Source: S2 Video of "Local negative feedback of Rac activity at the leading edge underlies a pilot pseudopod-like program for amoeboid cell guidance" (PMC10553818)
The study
The authors use blue light to recruit PI3K to the plasma membrane of migrating HL-60 cells (opto-PI3K), producing the lipid PIP3 at chosen places and times, and study how cells set their direction.

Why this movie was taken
It belongs to the basic description of single-spot stimulation, in which a tracking program keeps a light spot at a chosen part of a moving cell (such as side, front or back); unstimulated and uniformly lit cells were also filmed in the study. Four panels, one assay each; they are not labelled, so which panel had which pattern is unsure. TIRF images of cells under agarose. Grey signal (apparently darker = more) is Pak-PBD-mCherry, a biosensor mainly for active Rac. The caption says dashed lines bound the lit area. In the matching figures, crossed grey dashed lines mark the cell's position when stimulation starts, with initial movement rotated to point up. Coloured outlines are not explained. Clock in seconds, 0 = stimulation start; about -62 to 307 s, roughly 6 s per frame. Scale bars 50 µm.

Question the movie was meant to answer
How, if at all, do cell movement and the Rac signal change after the light starts, and does this differ between panels?

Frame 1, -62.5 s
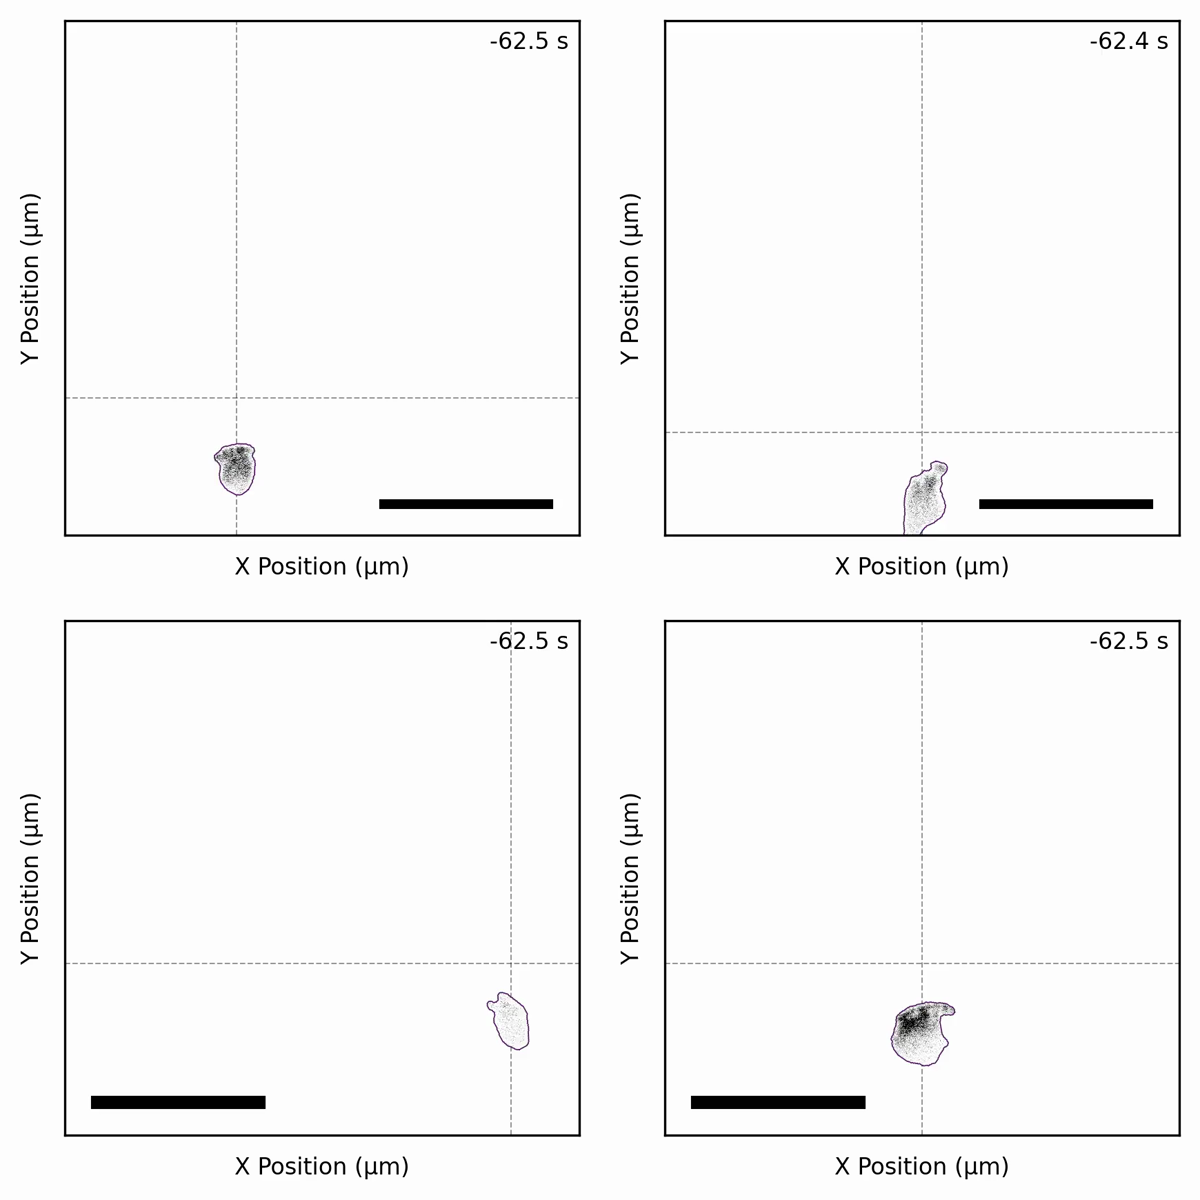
These HL-60 cells crawl like neutrophils, flattened under agarose and continually choosing where to place one dominant front. In such cells, PI3K makes PIP3 at the membrane, which helps activate Rac. Rac drives branched actin assembly that pushes the front out, while RhoA and myosin contract the rear. Pak-PBD binds active Rac, so its enrichment at the membrane next to the coverslip reports where the front program is on. The study recruits PI3K with a light spot that follows a moving cell, beside cells left unlit or lit all over, asking whether local PIP3 can redirect a cell that already has a front, or whether existing polarity limits the response.

A minute before the light, the cells already appear polarized by their own signalling. Active Rac is concentrated toward the leading side in the upper-left and lower-right cells and fades toward the rounded rear. The upper-right cell shows a weaker, patchier bias and is cut off by the panel edge. The lower-left cell is faint throughout, which may mean low sensor expression rather than low Rac. Small lobes at the fronts are probably exploratory protrusions. All four lie about 15–20 µm short of their start-of-stimulation marks, implying roughly 0.3 µm/s of unprompted migration, but one frame cannot show movement.

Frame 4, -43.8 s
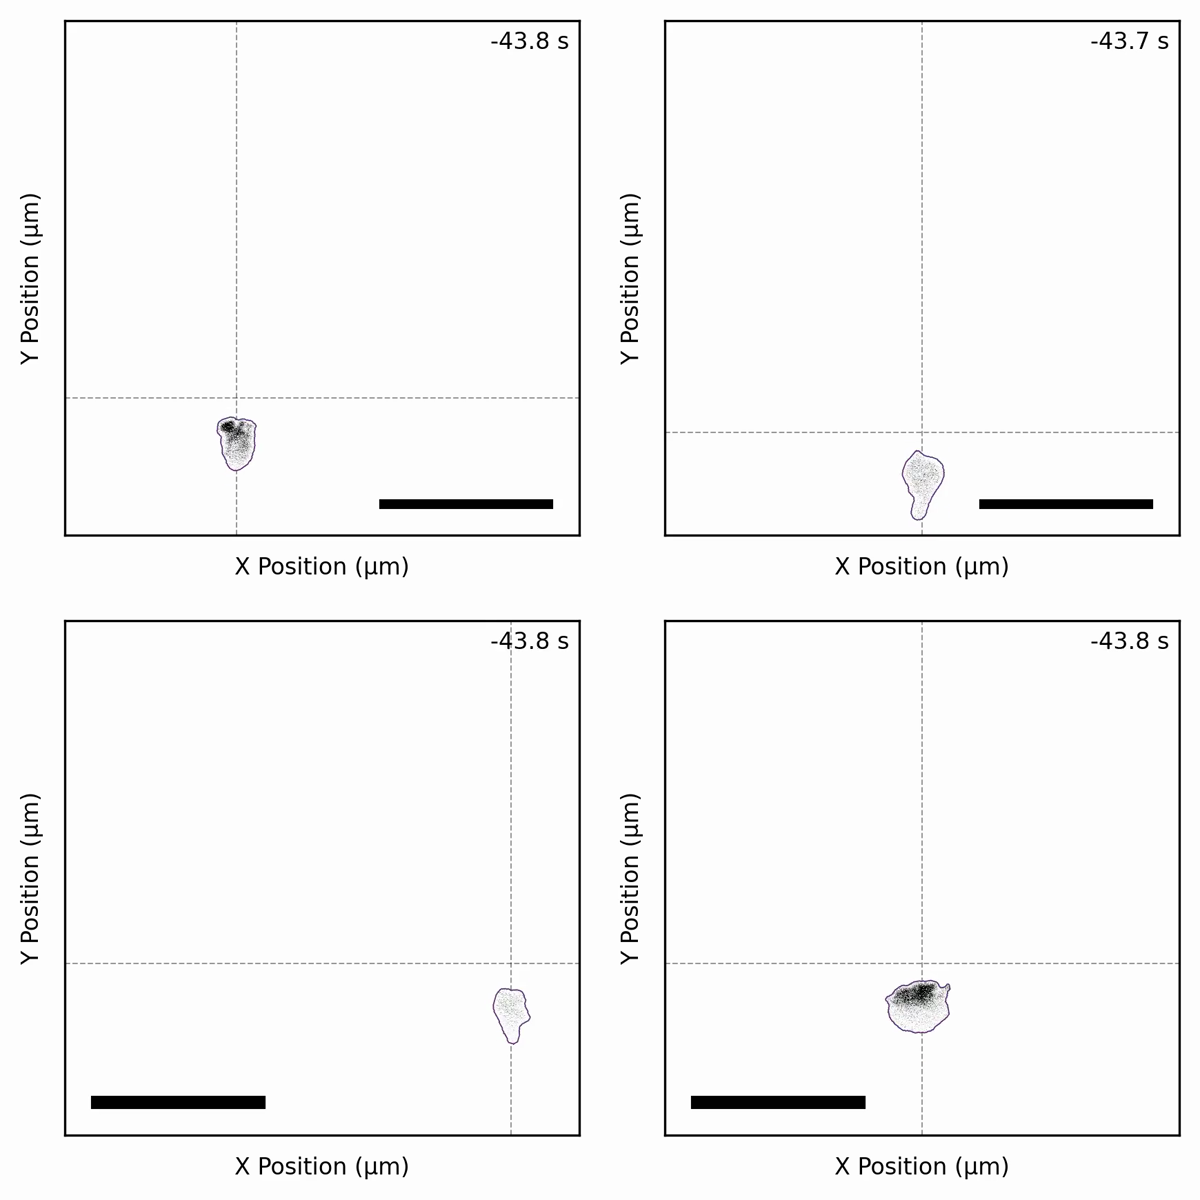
Before any light, the cells steer themselves: each keeps one overall direction while its front is continually rebuilt. The upper-left and lower-right cells have advanced about 7–8 µm, or 0.4 µm/s, so migration is now seen directly. In the upper-left cell, active Rac gathers into a hotspot at one front corner, while front and rear advance nearly equally. In the lower-right cell, the hooked side lobe is absorbed or withdrawn, Rac shifts toward the middle of the front and the rear catches up, leaving a short, broad cell. Rac-driven actin assembly and myosin contraction are probably coupled here, with competition between protrusions favouring the dominant front.

The upper-right cell loses its side lobe and patchy Rac enrichment, becoming a teardrop with a narrow tail. The lower-left cell also drops its lobe but advances only 1–2 µm, so the earlier 0.3 µm/s estimate does not describe its pace now. These unprompted changes are the baseline for judging light responses.

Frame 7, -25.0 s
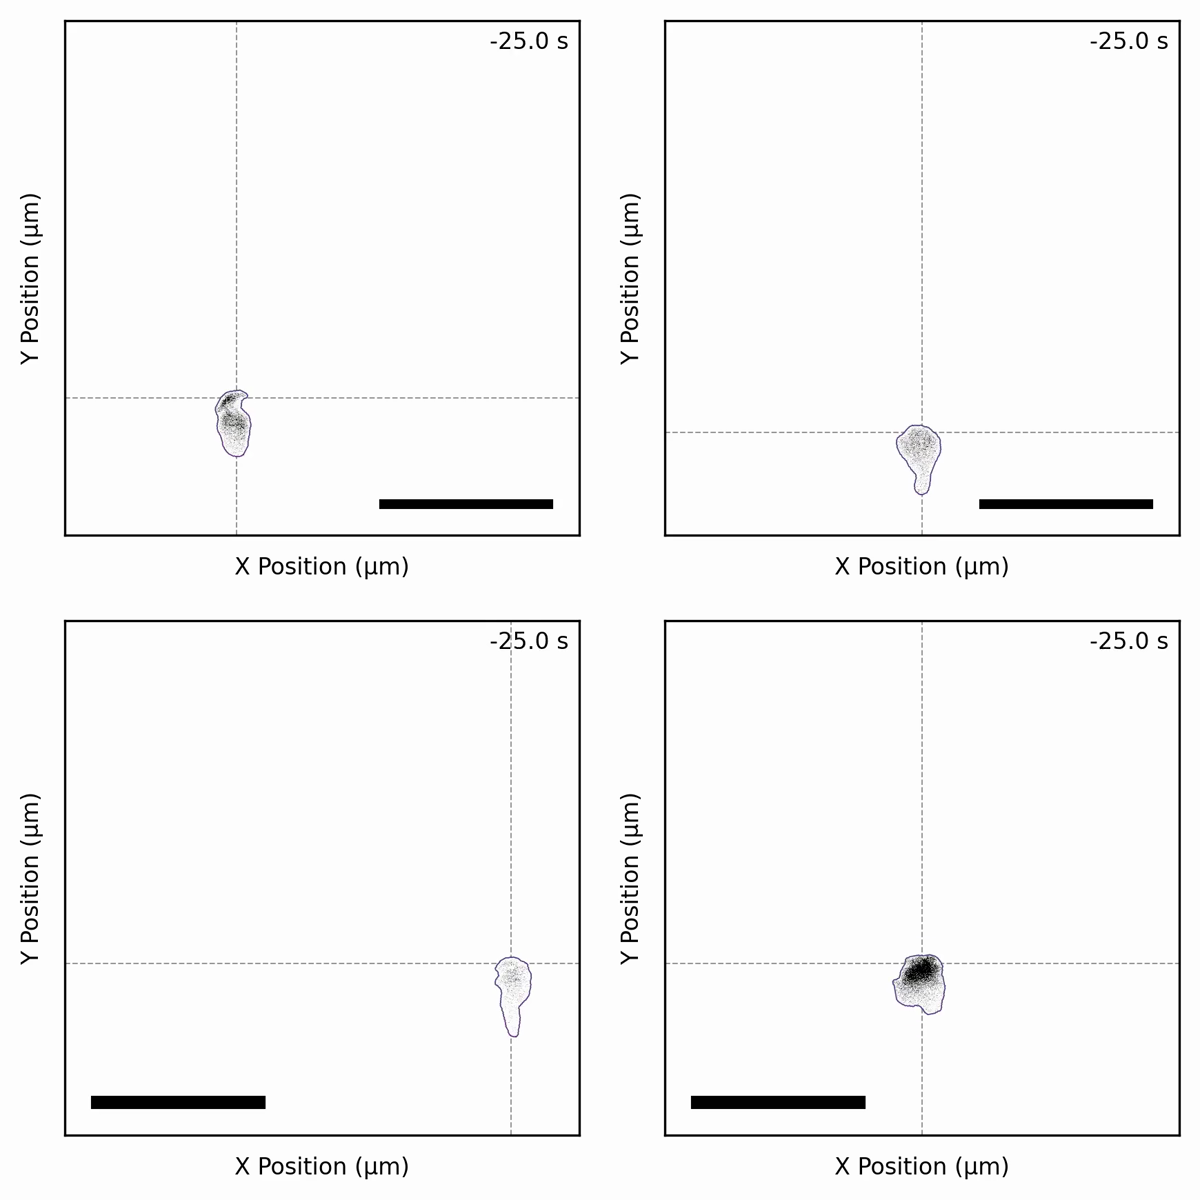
The unstimulated cells keep their heading but run their front and rear on different schedules. In the upper-left cell, the corner holding the Rac hotspot becomes the leading protrusion while the other corner disappears. Rac then spreads along the edge and weakens as the tip hooks sideways around a notch; local inhibition or loss of actin support may be ending that burst, though membrane lifting off the coverslip would also dim the signal. The front gains about 8 µm and the rear about 4.

The lower-left cell recovers from its slow phase: its front advances about 9 µm while its rear moves only about 2, drawing out a narrow tail. Rear adhesion or delayed myosin contraction could explain the lag. The upper-right cell instead moves front and tail together, about 7 µm, despite weak Rac polarity.

The lower-right cell narrows and loses its corner spike as Rac condenses from a broad band into one compact frontal patch, consistent with the dominant front winning.

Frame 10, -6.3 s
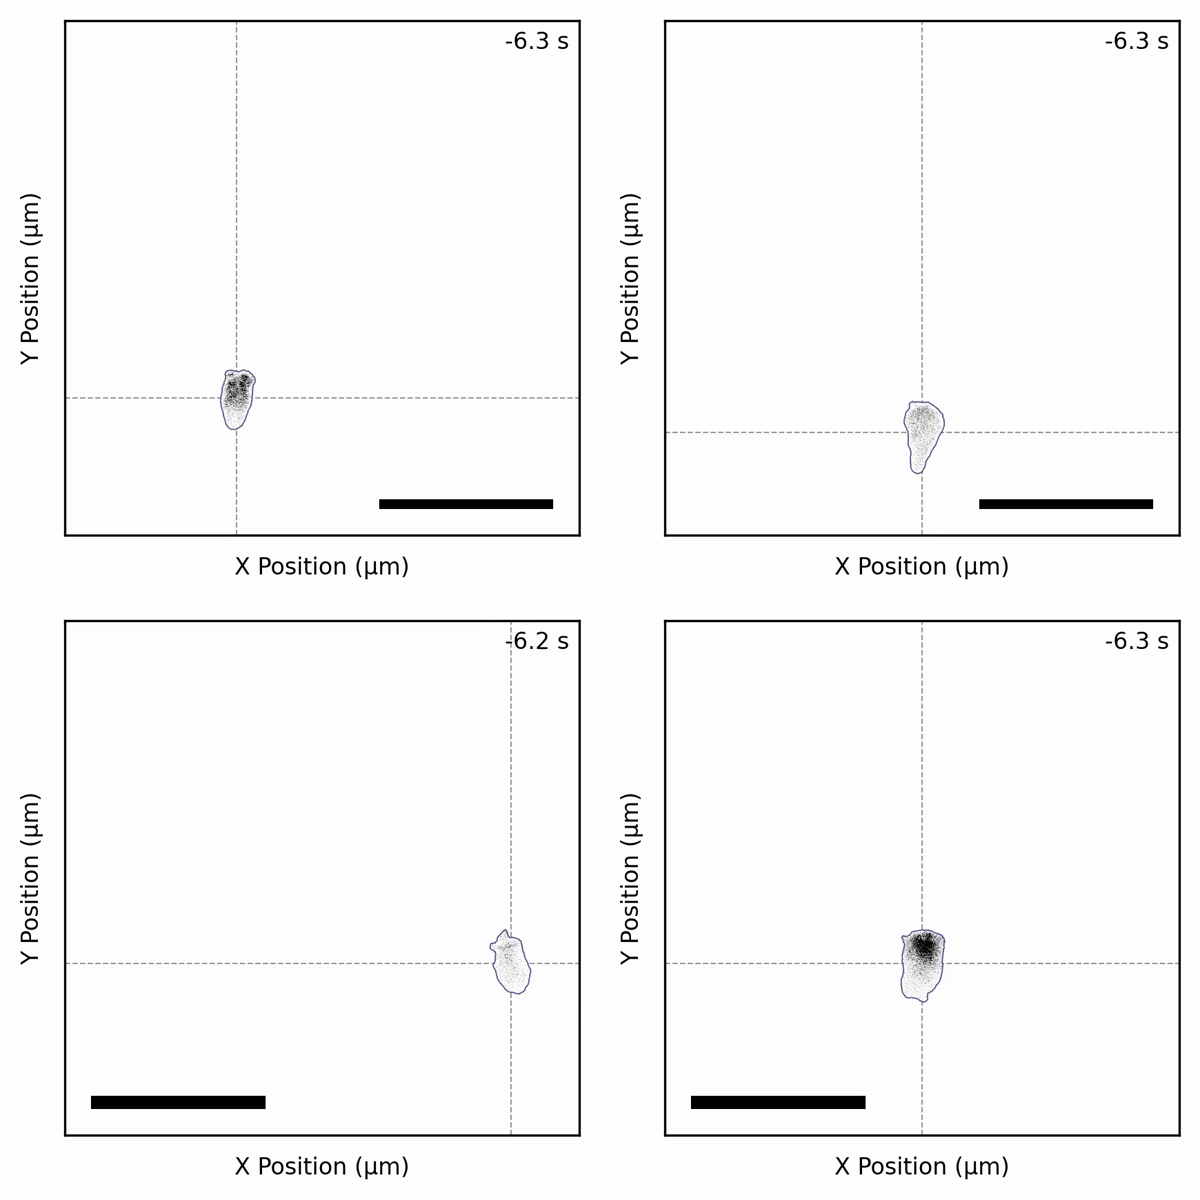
Still without light, the cells turn over their fronts and rears in abrupt steps. In the upper-left cell, active Rac re-ignites within about 6 s as a band across the whole front, contracts to a smaller focus, then spreads through the front half as the hook and notch disappear. The earlier idea of an ending burst therefore describes only a brief lull; positive feedback followed by local inhibition could produce such cycling, though changing membrane contact also affects TIRF signal. Its rear gains about 8 µm, slightly outpacing the front.

The lower-left cell snaps its tail in by about 10 µm in one 6-s interval, then slows sharply, probably because adhesion held against myosin tension until it released. Its front becomes lobed and veers sideways. The upper-right cell briefly raises and loses a small protrusion while advancing 6–7 µm. The lower-right cell keeps its frontal Rac patch but lengthens, its front advancing about 7 µm and its rear about 4.

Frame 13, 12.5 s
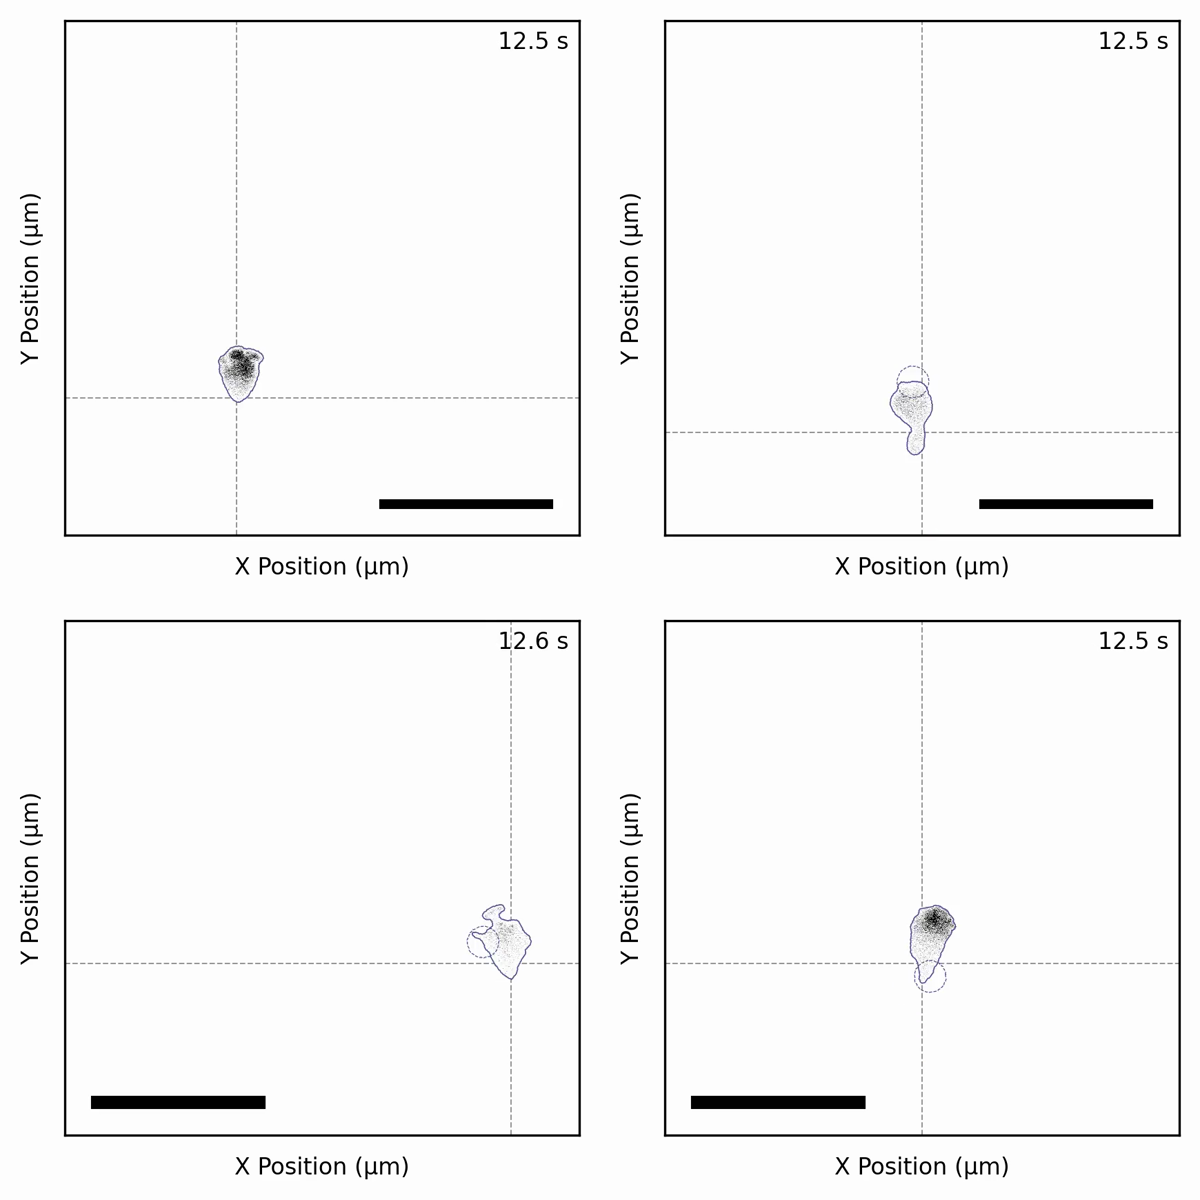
Light now comes on, but in the first 12 s none of the cells visibly changes course in response, probably because recruited PI3K must build up PIP3 and then Rac activity. In the companion movie of an immobilized cell, both sensors first rise about 15–20 s after local light. The dashed spots, about 9 µm wide, sit at the front of the upper-right cell, one side of the lower-left cell and the rear of the lower-right cell. In this assay each spot follows its cell but keeps a fixed laboratory direction, so "front", "side" and "rear" describe only the starting position. The upper-left cell has no spot; it may be the unstimulated or uniformly lit case.

The rear-lit cell keeps active Rac at its original front, though the signal dims by about 20%. It gains about 7 µm there and narrows its lit rear into a tail, so myosin contraction probably still dominates. The side-lit cell grows a lobe in the spot, but lobes existed there before light, a second front lobe hooks beside it, and Rac shows no clear enrichment. The front-lit cell advances 6 µm with no Rac surge while a neck pinches its tail. The spotless cell splits its frontal Rac into two foci, then merges them as its front broadens.

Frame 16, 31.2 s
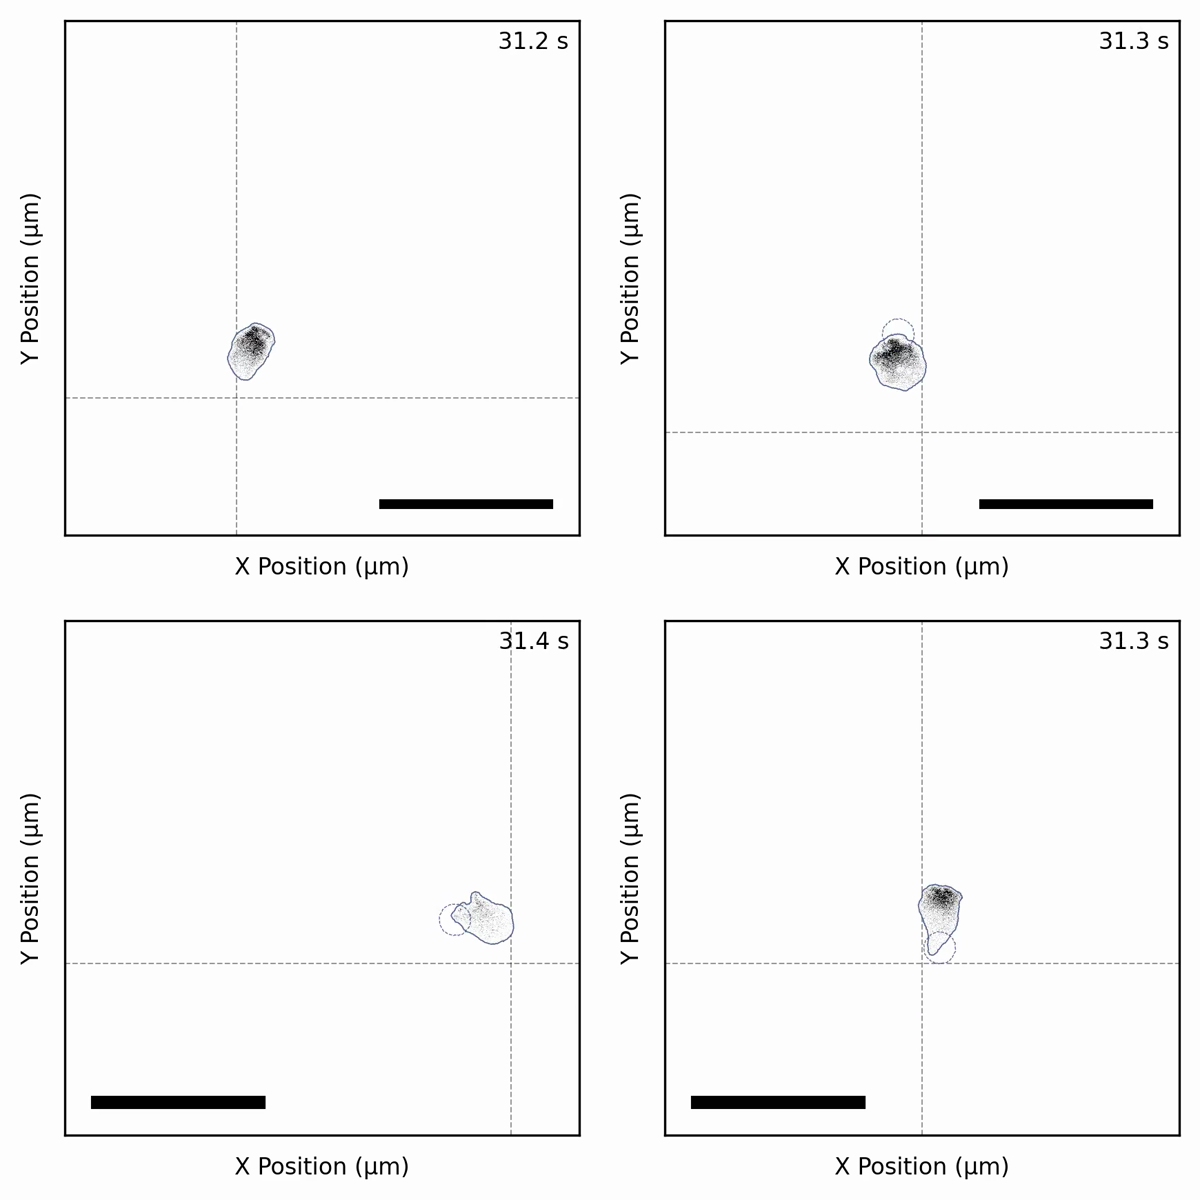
Front-directed light now appears to reinforce the upper-right cell's existing front. Active Rac, weak until now, appears at one flank of the spot by 19 s, intensifies there, then spreads across the front half, roughly tripling the cell's signal by 31 s. The front gains about 14 µm in 19 s, roughly twice its earlier pace, and the body widens from about 12 to 16 µm. Its tail retracts mostly in the last 6 s, probably when adhesion yields to myosin tension. PIP3-driven Rac feedback fits this sequence, and the delay matches the local Rac rise in the companion immobilized cell. Closer membrane contact could add signal, but the spotless cell's spontaneous burst was only about 1.5-fold and it shows no comparable rise now.

The side-lit cell swings its axis and faint Rac toward the spot: the lit side advances about 8 µm and the old tail is pulled in, leaving a small competing spike. Its earlier veer keeps causation uncertain.

The rear-lit cell keeps its polarity but not its Rac level: frontal Rac drops to about half its pre-light value by 25 s, then starts to recover by 31 s. Competition from PIP3 at the rear could drain the front, though such dips can be spontaneous. No Rac focus forms in the lit tail, and the front still advances about 6 µm. The spotless cell consolidates one frontal Rac patch and veers modestly, showing that small turns need no spot.

